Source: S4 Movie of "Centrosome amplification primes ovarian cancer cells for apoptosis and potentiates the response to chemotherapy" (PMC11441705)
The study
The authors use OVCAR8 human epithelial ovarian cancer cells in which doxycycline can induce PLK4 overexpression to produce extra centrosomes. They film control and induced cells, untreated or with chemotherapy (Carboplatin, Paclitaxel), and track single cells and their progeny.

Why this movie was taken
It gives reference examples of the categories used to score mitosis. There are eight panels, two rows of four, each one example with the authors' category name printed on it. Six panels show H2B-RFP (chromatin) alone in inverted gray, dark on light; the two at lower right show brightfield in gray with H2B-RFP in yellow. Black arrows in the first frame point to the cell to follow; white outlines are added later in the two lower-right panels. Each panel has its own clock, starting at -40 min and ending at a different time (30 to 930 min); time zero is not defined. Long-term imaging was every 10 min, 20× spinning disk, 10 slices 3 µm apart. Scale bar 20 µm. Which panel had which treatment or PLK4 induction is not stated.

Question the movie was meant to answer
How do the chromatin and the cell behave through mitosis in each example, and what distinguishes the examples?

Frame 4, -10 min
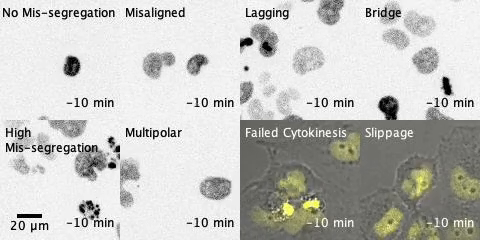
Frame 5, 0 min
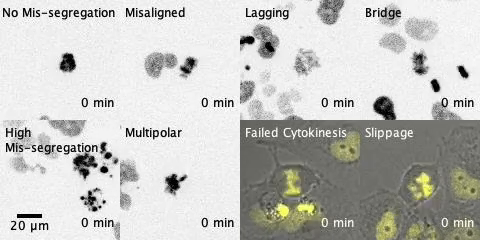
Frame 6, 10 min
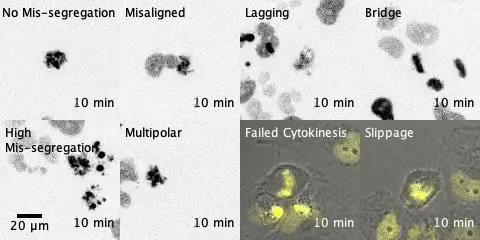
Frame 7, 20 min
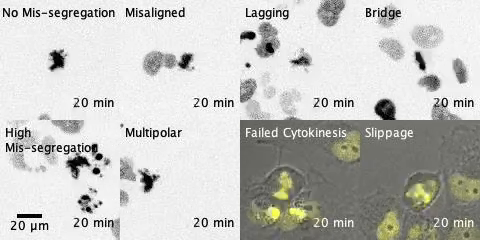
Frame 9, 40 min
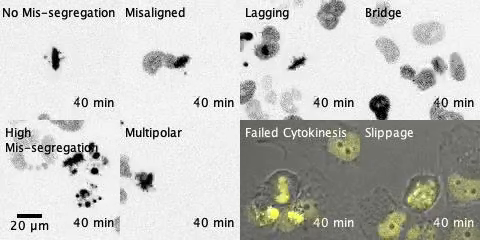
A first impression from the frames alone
Dense chromatin bodies predate mitosis and travel with the dividing cell, as if attached or engulfed. Seen: the round bodies are already beside the nucleus before envelope breakdown, so those bodies cannot come from this division. From 0 to 80 min the dividing cell's chromatin shifts roughly 17 µm, and the nearest bodies shift by about the same amount, keeping an offset of roughly 16 µm. The separate fragment cluster below stays nearly in place, and the nucleus above moves differently, so simple stage drift does not explain it. Inference: the bodies may be apoptotic debris tethered to, or engulfed by, the mitotic cell. Such cargo would confuse scoring of mis-segregation and might crowd the spindle.

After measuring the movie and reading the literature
Dead-cell debris rides on a dividing cancer cell
The dark round bodies beside this one dividing cancer cell were there before it divided and travelled with it, and the paper's own brightfield picture of what appears to be the same cell shows them in a clump that looks like dead-cell debris lying against its outside.

What could not be tested comes first. There is no membrane marker, depth stack or lysosome reporter, so adhesion and partial wrapping remain open, and the raw brightfield movie of this cell was not found. The tracked case is one cell.

In the High Mis-segregation panel, dense round H2B-positive bodies lie beside the arrowed nucleus from -40 min, before its envelope breaks down. They are not products of this division. From 0 to 80 min the plate travels 17.6 µm and two tracked bodies travel 16.7 and 17.6 µm along nearly the same path. The lower cluster moves 5.5 µm by centroid (9.2 µm for its largest body), and the neighbouring nuclei move differently, so this is not stage drift. Going into anaphase, body and daughters jump down together by 17-18 px while the cluster moves (+6,+6) px. Against this, step-by-step correlations are weak (0.43 and 0.30), and the distance to the unattached cluster is also nearly constant. The claim therefore rests on net direction and the large steps.

The first reader offered tethered or engulfed. Fig 1A appears to show the same cell flipped top to bottom, matched by eye. Before anaphase the bodies lie outside the round brightfield outline, in refractile granular material. Engulfment is thus unlikely. At +10 min debris and daughters overlap, and the image is small.

Two S3 mitoses, chosen because debris touched them, agree in 2 of 2: the debris is displaced as the cell rounds and stays outside the outline. In the second, a separate clump nearby barely moved, a useful control. But in both the offset later drifted by 10-14 µm, and in the second the debris moved off as a daughter spread. So the contact is loose, and the steady offset of S4 did not repeat. How often this happens was not counted.

The nearest opened papers show epithelial cells tethering corpses, mitotic cells strengthening adhesion to living neighbours and engulfed nuclei inside dividing cells. What is left as new is only a small case of a known kind.

That the bodies are apoptotic is inferred from their look. Spindle crowding is untested. A scoring error is not shown: an off-plate bar is visible before anaphase, and the authors had brightfield. One of their arrows does point to a fragment beside a pre-existing body. The figures and letters opened mention debris or apoptotic bodies only in fixed cells.

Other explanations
1. Engulfed bodies carried inside, about 0.05. For: steady offset. Against: outside the outline in Fig 1A and in 2 of 2 S3 mitoses. Partial wrapping is untested.
2. Shared local motion without attachment, about 0.07. For: weak step correlations; neighbours also move a few µm. Against: cluster, left nuclei and upper nucleus move differently; joint jump at 80-90 min.
3. The cell's own chromosomes or micronuclei, about 0.03. Against: dense at -40 min and outside the outline. The short off-plate bar in frames 9-13 is the exception and is probably the cell's own.
4. Debris crowds the spindle or causes mis-segregation: untested; n = 1 and no matched debris-free cells scored.

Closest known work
Nearest opened: PMC3728300, epithelial cells can tether apoptotic cells, with CD14 as a tether. Same: corpse held by a non-professional phagocyte. Differs: no mitosis. 
PMC10104879 (opened): mitotic HeLa cells strengthen adhesion to adjacent cells. Differs: living neighbours, not corpses.
PMC9816111 (opened): engulfed nuclei persist inside dividing Pals1-mutant progenitors, with longer mitosis. Differs: internal, entosis-like.
Search results only: PMC9632905, PMC6695441.
Left as new: only the small case that debris contact persists through rounding and division; I did not find it described, in 6 searches' worth or fewer of abstracts, which is a weak test.

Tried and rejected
Template search for this cell in S2, S3 and S5: best 0.77, no convincing hit. Repeated in S3 and S5 with flipped and rotated templates: best 0.795, scattered places. The control template re-found itself at 0.96 (20 min) and 0.84 (60 min) but failed at 100 min, so absence is likely but not proved. First search timed out. Step correlation and scalar plate-to-cluster distance did not discriminate.

